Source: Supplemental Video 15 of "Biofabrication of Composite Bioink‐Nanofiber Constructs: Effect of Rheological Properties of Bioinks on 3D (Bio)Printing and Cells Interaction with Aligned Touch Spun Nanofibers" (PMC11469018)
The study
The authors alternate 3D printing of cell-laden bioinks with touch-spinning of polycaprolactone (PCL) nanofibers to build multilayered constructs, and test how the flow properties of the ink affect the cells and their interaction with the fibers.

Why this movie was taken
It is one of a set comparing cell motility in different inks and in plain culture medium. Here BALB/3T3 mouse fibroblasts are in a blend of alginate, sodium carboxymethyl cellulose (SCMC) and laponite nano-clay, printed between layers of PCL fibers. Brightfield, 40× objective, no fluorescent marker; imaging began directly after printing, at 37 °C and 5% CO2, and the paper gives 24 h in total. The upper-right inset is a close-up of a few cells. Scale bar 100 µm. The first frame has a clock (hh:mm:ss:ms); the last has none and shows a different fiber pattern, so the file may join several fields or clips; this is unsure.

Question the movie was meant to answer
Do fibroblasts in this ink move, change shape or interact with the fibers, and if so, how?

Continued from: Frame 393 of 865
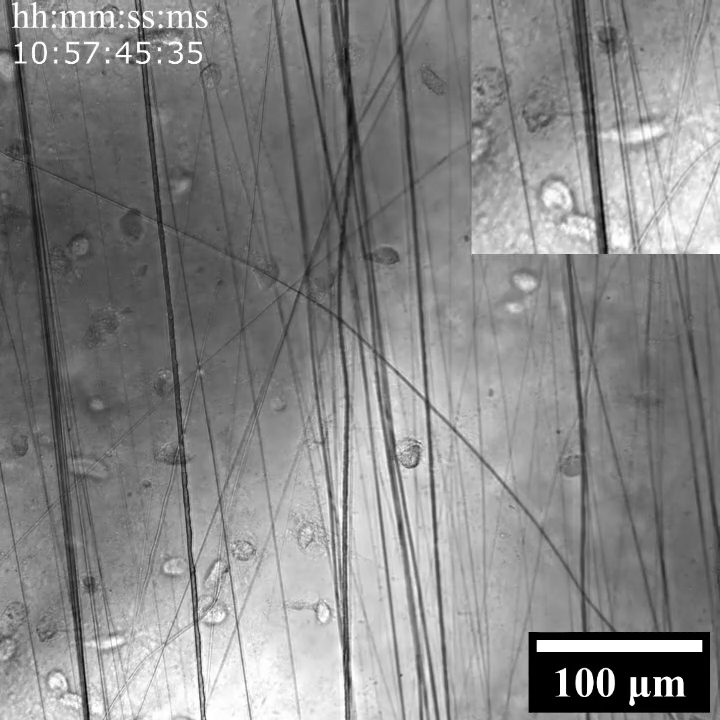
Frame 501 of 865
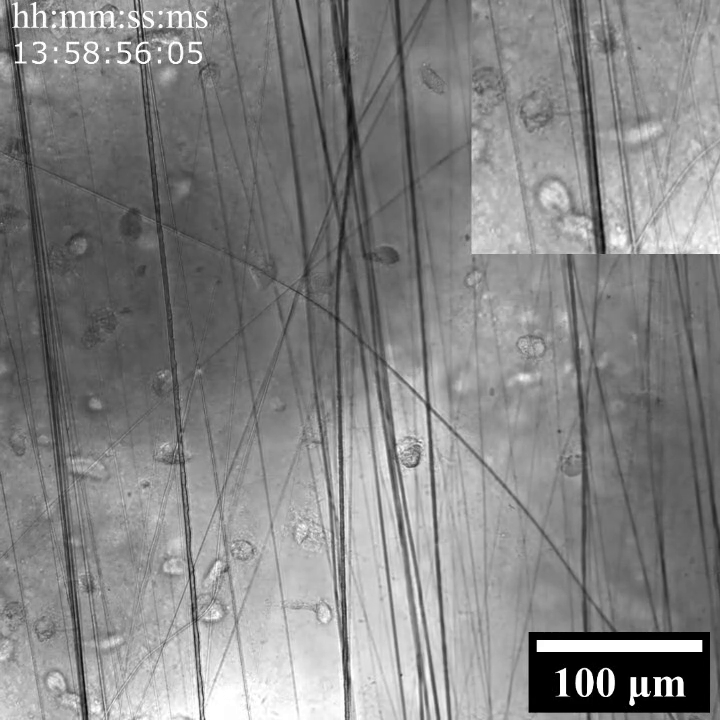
A layer of ink or liquid is carrying loose cells past the held residents, now slowly enough to imitate crawling. The oval cell below the inset and its bright companion, joined at the inset's edge by a third, rounded cell, travel in the same direction through the fibers. They move about 10 µm in the first 90 minutes, then about 30 µm in the next hour, at up to 0.6 µm/min. From about 13:35 all three turn, reversing slightly and shifting sideways together. Cells crawling independently would not be expected to share changes of speed and direction, so coherent ink creep or slow flow fits best, and speeds in the fibroblast range do not by themselves establish crawling.

The rounded trio, the granular cell and the tailed cell hold their places to within a few micrometres. The wrinkled inset cell looks rounder and its spindle neighbour dimmer, probably through a small change in depth. After 14 hours, no cell visibly spreads along PCL.

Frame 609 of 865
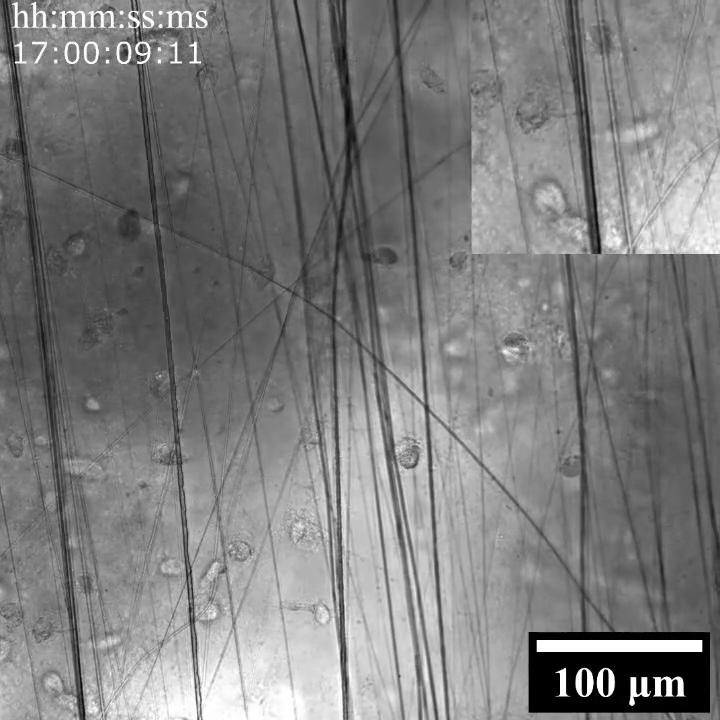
The creep around the held residents has reversed: loosely held cells now head back the way they came, slowing as they go. Near the inset, the bright companion moves about 17 µm back toward the oval cell, mostly before 15:29, until they overlap. The oval cell moves about 8 µm, chiefly sideways, and the third, rounded cell about 14 µm on a diagonal; blurred bodies around them turn back too. A shared reversal followed by a shared slowing is hard to explain by cell decisions and fits recoil or a change of pressure in the ink or liquid. Their unequal distances suggest shear that varies with depth, so the layer no longer moves as one block. The overlap may be one cell passing above another rather than contact.

As they overlap, the oval cell's clear outline gives way to a coarse, granular patch, and specks and another granular body appear nearby. Accumulated debris, cell damage or defocus could explain this; brightfield alone cannot show death.

The rounded trio, the tailed cell and the granular cell keep their places against the PCL apart from shared drift of 1–2 µm. Seventeen hours in, no cell visibly spreads along a fiber.

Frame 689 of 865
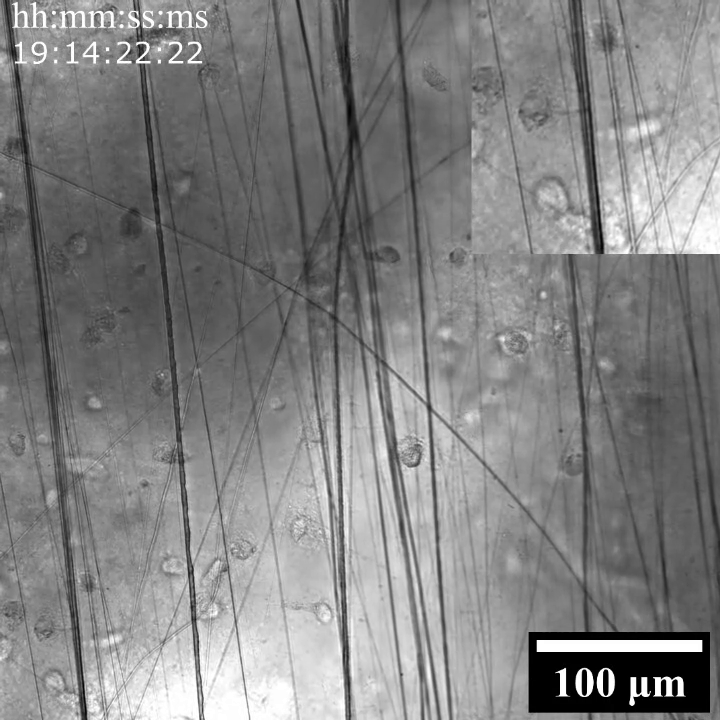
The construct is close to a standstill, for cells and ink alike. Over 134 minutes the rounded trio, the tailed cell, the granular cell and the round cell among the central bundles keep their places on the PCL to within about 1–2 µm after a small shared drift. The blurred bodies and the small bright dot below the inset creep only about 5–8 µm, mostly in one direction, or about 0.05 µm/min, roughly a tenth of their earlier rate. Ongoing crawling should not fade in all of them together, so fading flow or ink that has stiffened, perhaps as laponite rebuilds its network, fits better.

The overlapping cell below the inset now has a distinct, round, granular outline, so defocus or overlap probably explains much of the earlier blurring; damage remains open. In other work, 3T3 cells on adhesive plastic spread within hours. Here none visibly does along a fiber after 19 hours, consistent with poor adhesion or confinement, though low viability could look the same.

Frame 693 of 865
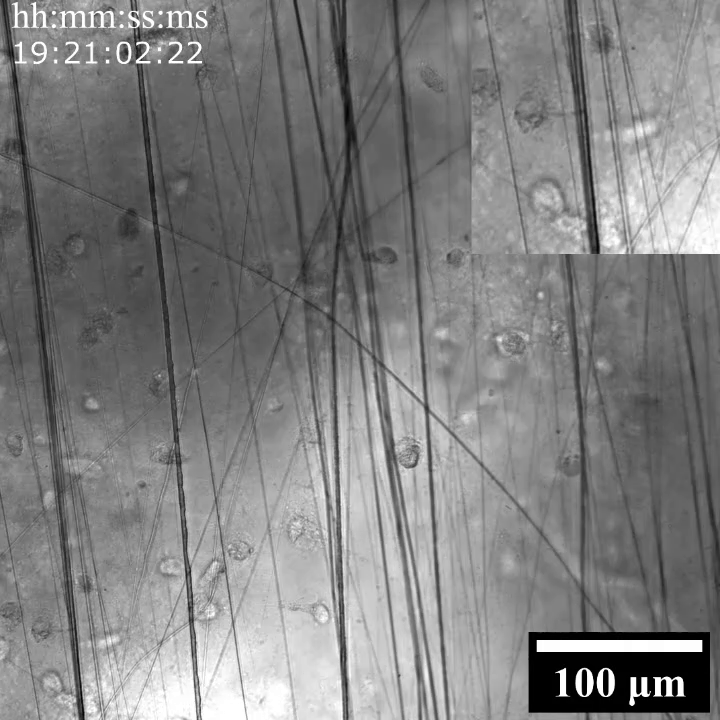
The construct stays at a standstill, with no fibroblast visibly moving relative to its surroundings over these 6.7 minutes. The rounded trio, the tailed cell, the granular cell, the overlapping cell below the inset and the PCL bundles near them all shift by about 1–2 µm in the same direction, so this is drift of the stage or the whole gel.

The small bright dot and blurred bodies below the inset make the same shift, which means the formerly mobile layer now moves with the fibers. At 0.05 µm/min those bodies would advance only about 0.3 µm, too little to resolve here, so very slow creep cannot be excluded. Crawling at 0.3–0.7 µm/min would cover roughly 2–5 µm and should be at or just above detection, but no tracked cell shows it. The tail and the round outlines persist without clear change, fitting confinement or low cell activity, which brightfield cannot separate.

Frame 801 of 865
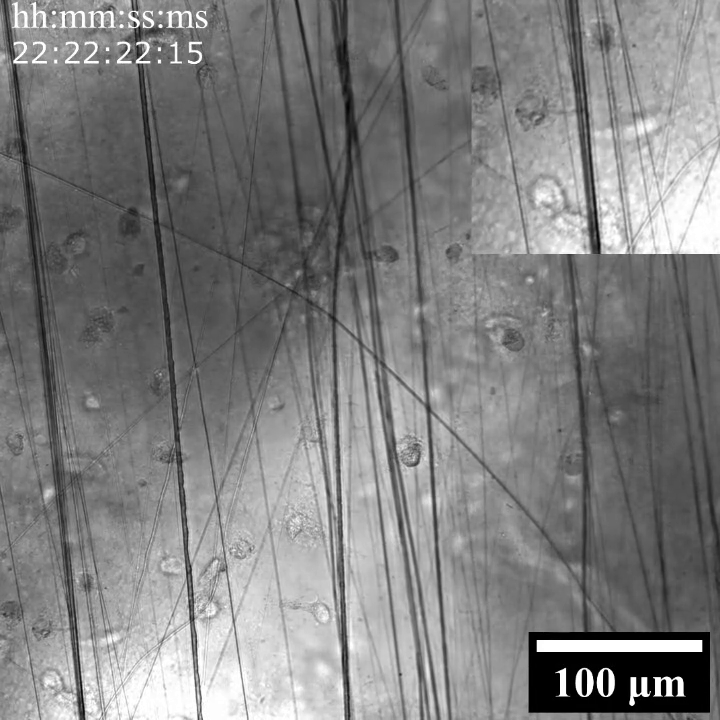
The ink is nearly set but still creeps, so my earlier "standstill" holds for the residents and not for the loose layer. Over three hours, the small bright dot and the blurred bodies below the inset move about 10–15 µm along nearly parallel paths, at roughly 0.06–0.08 µm/min, while the thick bundles shift by only 1–2 µm. Movement this slow and shared fits relaxing ink better than independent crawling. Blurred bodies also gather near the central fiber crossing, probably brought by the same creep.

The overlapping cell below the inset changes most. By about 20:51 its round, bright-rimmed outline has become a compact, darker oval with a pale crescent on one side, and this then persists. The two overlapped bodies may be sliding apart, or one cell may be contracting or being damaged; brightfield cannot decide.

The rounded trio and the tailed cell stay in place, and no fibroblast visibly spreads along PCL after 22 hours, fitting trapping, poor adhesion or low viability.

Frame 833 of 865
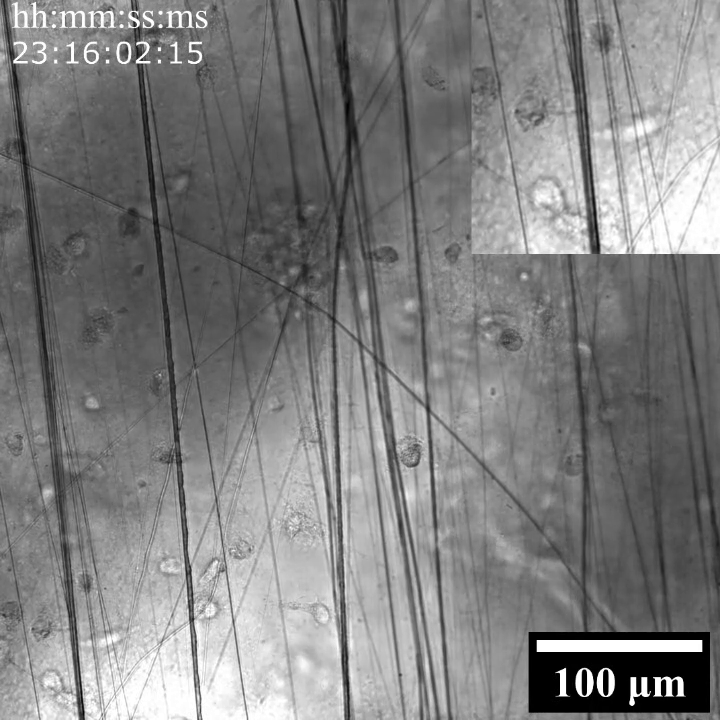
The held fibroblasts stay in place, while the loose layer keeps creeping at much the same pace over these 54 minutes. The small bright dot below the inset moves about 4 µm, and a blurred body beside the central bundles moves about 6 µm in nearly the same direction, roughly 0.07–0.1 µm/min, while nearby thick bundles stay fixed. My description of the ink as "nearly set" therefore suggested too steady a stiffening: slow flow or viscous relaxation has not died away since 19 hours.

The patch of blurred bodies at the central fiber crossing looks broader and more distinct, so creep may still be delivering cells or debris there, though movement toward the focal plane is also possible. Under the crescent beside the compact oval, a second, pale round outline now shows, about 12 µm from the oval's center. The crescent is therefore probably the rim of another body, so two overlapping cells are being sheared apart rather than one cell contracting. A few cells on the left lose sharpness, probably through a small change in depth. The rounded trio and tailed cell neither advance nor spread along PCL.

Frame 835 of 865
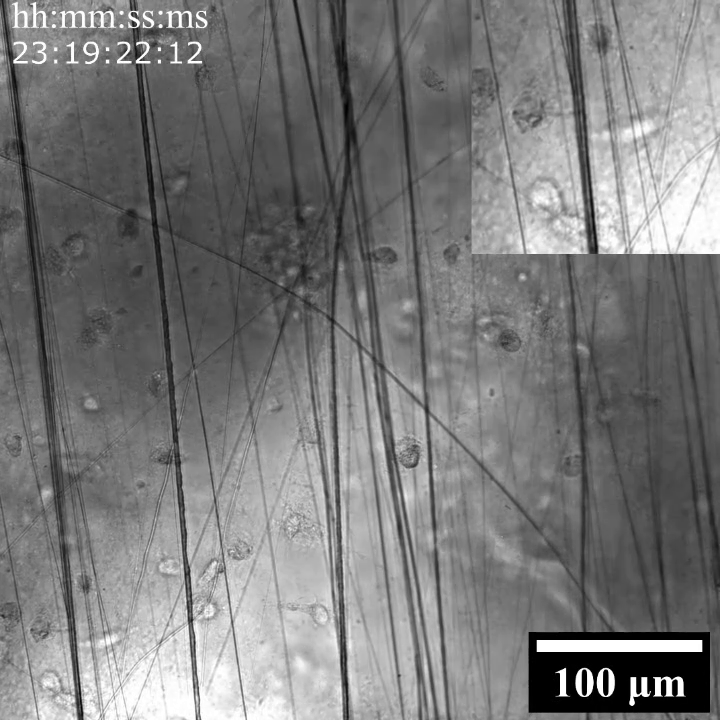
The system did not visibly change over these 3.3 minutes: the fibroblasts remain held among the PCL fibers. The rounded trio, the tailed cell, the compact oval below the inset and the inset cells all shift about 1 µm in the same direction as the nearby bundles, so this is slight drift of the stage or gel. The small bright dot makes nearly the same shift. At the recent creep of 0.07–0.1 µm/min it would advance only about 0.3 µm on its own, so this interval cannot show whether the loose layer is still flowing.

A granular patch between two left-hand bundles now resolves into two darker lumps. Cells nearby had just lost sharpness, so a small return in focus is likelier than a cell dividing or breaking up this fast. The oval keeps its crescent, the patch at the central crossing is unchanged, and no cell extends along PCL.

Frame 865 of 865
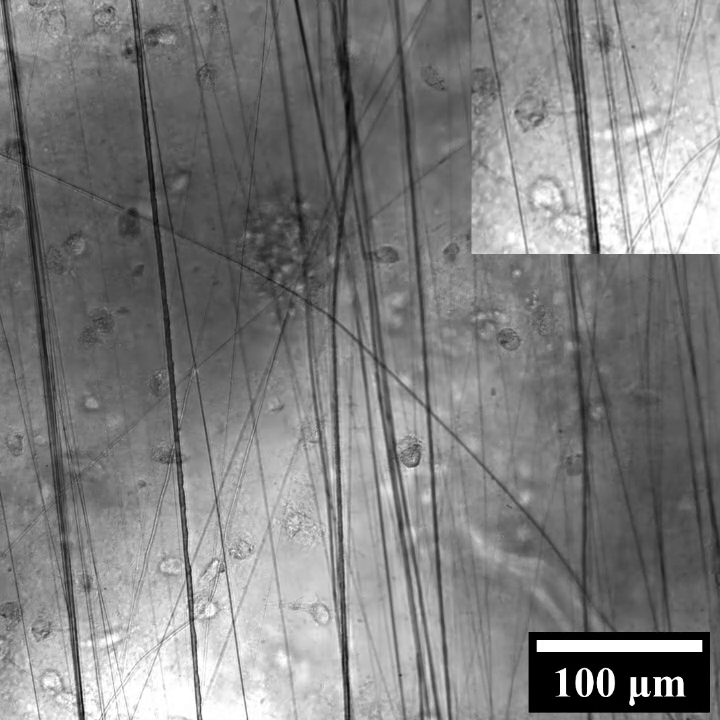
The fibroblasts finish the day where the construct holds them, while the softer layer still creeps past. The clock is last seen at about 23:56, so this interval covers roughly 50 minutes. The small bright dot below the inset moves about 5 µm relative to the fibers, near 0.1 µm/min, so flow or viscous relaxation has not stopped. A curved boundary near the scale bar also becomes clearer, probably ink shifting or changing depth. The patch at the central crossing, now about 40 by 70 µm and made of many small bodies, looks denser, through continued delivery or a change in depth. The compact oval and the pale body beside it remain separate outlines. The rounded trio, tailed cell and inset cells shift only about 1–2 µm with the PCL. The cells now visible where the clock stood were hidden rather than new, and the matching fibers confirm the same field.

Overall, some cells reshaped and several travelled, but shared paths, speeds and reversals point mostly to passive transport. No followed cell clearly migrated or spread along PCL; the tailed cell, whose tail still ends at a thin fiber, is the best candidate for attachment. Confinement, poor adhesion and low viability all remain possible; a live/dead stain and an adhesive-ink control would help separate them.

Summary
This construct holds fibroblasts in a soft, relaxing ink crossed by PCL fibers, and physical retention and flow appear to dominate over cell-driven movement. At the start the cells are compact and lie at several depths. During the first four hours a few reshape in place, while cells and fibers jump together several times (about 150 µm by 0:54, about 210 µm by 3:51), through stage moves or gel slip. A separate liquid or yielding layer carries debris and rounded cells past them at 6–10 µm/min around 3:00–3:51, then reverses near 4:15. From about 4 h a resident group, including a rounded trio and a tailed cell, stays in register with its local fibers. The fiber network itself widens slowly: left-hand bundles and their cells draw about 11 µm away from the right-hand ones by 24 h, fast at first (about 1.3 µm/h until 8 h) and then at about 0.2 µm/h. Loose cells creep at 0.3–0.7 µm/min between about 5 and 13.5 h, reverse together near 13:35, and move at only 0.05–0.1 µm/min from about 17 h. This decay probably reflects stress relaxation or stiffening of the ink, perhaps as laponite particles rebuild their network. Native alginate is bioinert unless modified for adhesion [PMC9774270], which may explain why no cell visibly spreads.

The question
The movie answers partly. A few cells change shape: most clearly, an oval cell rounds up between 3:51 and 4:05 and leaves a tail ending at a thin PCL fiber (frames 139–149). Several cells are displaced, but bodies that move in parallel, pause together (frames 187–223) and reverse together (frames 481–609) point to passive transport. The inset cell that moves alone (frames 179–227) leaves weak-adhesion crawling possible. Cells touch or overlap PCL in projection, yet none visibly stretches or travels persistently along a fiber through frame 865. In the paper's culture-medium movie (Supplemental Video 16), many cells become spindles along the fibers within about 1.5 h, and in SCMC alone (Video 13) a few elongate along them by 14–19 h. The fibers can therefore guide these cells, and this ink probably blocks that response. Without a viability marker, confinement, poor adhesion and cell damage cannot be separated.

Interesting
1. The tailed cell keeps its thin process from about 4 to 24 h without advancing. The tail's end stays on a thin PCL fiber while the network widens, and it becomes beaded by about 11 h. It could be a retraction fiber anchored on PCL, a stalled protrusion or a cell stuck by one end; that it is held there is fairly clear, active adhesion is not. Live actin and membrane labels, vinculin staining and a Rho-kinase inhibitor would test it.

2. Several residents change from smooth bodies (around 4–6 h) to duller, ridged or granular ones by about 11 h, and the cell beside the central bundle gains a granular halo that grows to the end. This could mean declining viability, clay or protein adsorption (laponite adsorbs proteins [PMC10304651]), or secreted matrix. The change is fairly clear, though focus contributes; the cause is uncertain. Live/dead and caspase dyes, labeled laponite and fibronectin staining would separate these.

3. The long thin fiber starts bowed and straightens progressively from about 4:50, as the network widens and the cell straddling it fades. Widening that draws the fiber taut is the likelier cause; cell traction is possible with low confidence. Cell-free constructs, myosin inhibition and tracer beads would decide.

